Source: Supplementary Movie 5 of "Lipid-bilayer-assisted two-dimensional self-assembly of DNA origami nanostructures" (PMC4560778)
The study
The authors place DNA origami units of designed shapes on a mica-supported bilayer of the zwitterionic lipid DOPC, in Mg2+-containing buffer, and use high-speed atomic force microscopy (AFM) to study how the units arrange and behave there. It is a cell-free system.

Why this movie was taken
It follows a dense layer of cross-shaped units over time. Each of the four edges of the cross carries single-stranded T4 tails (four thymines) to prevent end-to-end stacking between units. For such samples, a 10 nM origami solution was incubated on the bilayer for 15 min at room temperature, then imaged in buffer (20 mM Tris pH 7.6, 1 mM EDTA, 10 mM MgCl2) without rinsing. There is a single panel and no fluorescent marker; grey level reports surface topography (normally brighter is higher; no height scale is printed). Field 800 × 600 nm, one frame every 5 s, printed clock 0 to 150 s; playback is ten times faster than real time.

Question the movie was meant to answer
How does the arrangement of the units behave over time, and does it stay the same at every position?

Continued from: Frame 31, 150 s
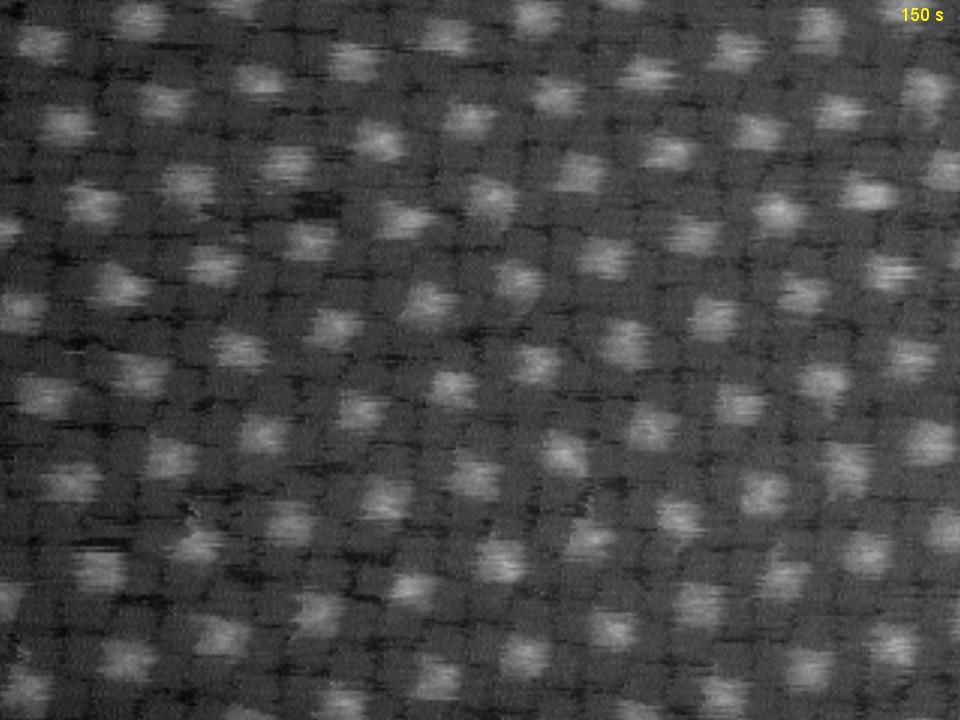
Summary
Cross-shaped DNA origami form a crowded, near-square lattice on DOPC, with raised centres about 74–77 nm apart and arms probably lying between neighbouring arms. Mg2+ probably bridges lipid and DNA weakly enough for sliding, while neighbours cage each unit. All sites in the field hold through 25 s. A cross leaves during the 30 s scan, and by 35 s a whole-unit vacancy is open at lower left. A neighbour probably hops into it by 45 s, and further exchanges close it by 65 s. After a quiet spell, a cross with a ragged arm seems to slide to the edge at 85 s and is back by 95 s. A second vacancy opens at the edge around 100 s, moves inward by 105 s, and reaches deeper sites by 115 s. It returns toward the edge by 130 s and is filled by 145 s. The lattice pattern persists throughout, although individual crosses change sites. Release, adsorption and tip pushing remain possible for some events.

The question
The lattice keeps its overall arrangement, but its units do not behave the same everywhere. Crosses in most of the field keep their sites from 0 to 150 s, moving only a nanometre or two about them. At lower left, crosses leave, hop or are replaced around a vacancy: 35 and 45 s show the first opening and refilling, 85–95 s a probable slide and return, and 105–130 s the vacancy wandering between sites. By 150 s every visible site is occupied again. The movie clearly shows this local difference in mobility. It only partly shows the mechanism, because units cross the field edge unseen, hops are seen only as torn images or as before-and-after pairs, and one small field gives few events.

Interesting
First, the ragged cross makes several hops, including a reversal (60, 85–95, 125–130 s). A frayed or missing arm might loosen its interlocking; I am moderately sure of its identity but unsure of this cause, since intact-looking crosses also hop. Crosses with one arm deliberately shortened, mixed at low density, would test it.

Second, the misshapen unit stays beside a gap throughout. That suggests a small void cannot release a unit, and a whole empty site is needed. Its persistence is clear, the explanation a guess. In the companion movie from half the origami concentration, the looser layer rearranges across the whole field between frames, which fits caging by crowding. Layers with controlled vacancy densities or known misfolded units would test it.

Third, vacancies stay open without collapsing, and linked moves can follow within about 0.1–0.2 s (85 and 125 s), perhaps because one move frees the next. Yet by my reading about ten of some sixteen moves were caught while the tip was crossing the units involved, although it spends only about a quarter of each scan there. The count depends on interpretation, but it suggests that the tip helps to trigger hops where a vacancy permits them. In HS-AFM of other systems the scanning tip can disrupt even strong binding (PMC7496922). Varying tip force, scan rate and scan direction would separate thermal from tip-driven hops, and rinsing away free origami would separate hopping from adsorption.

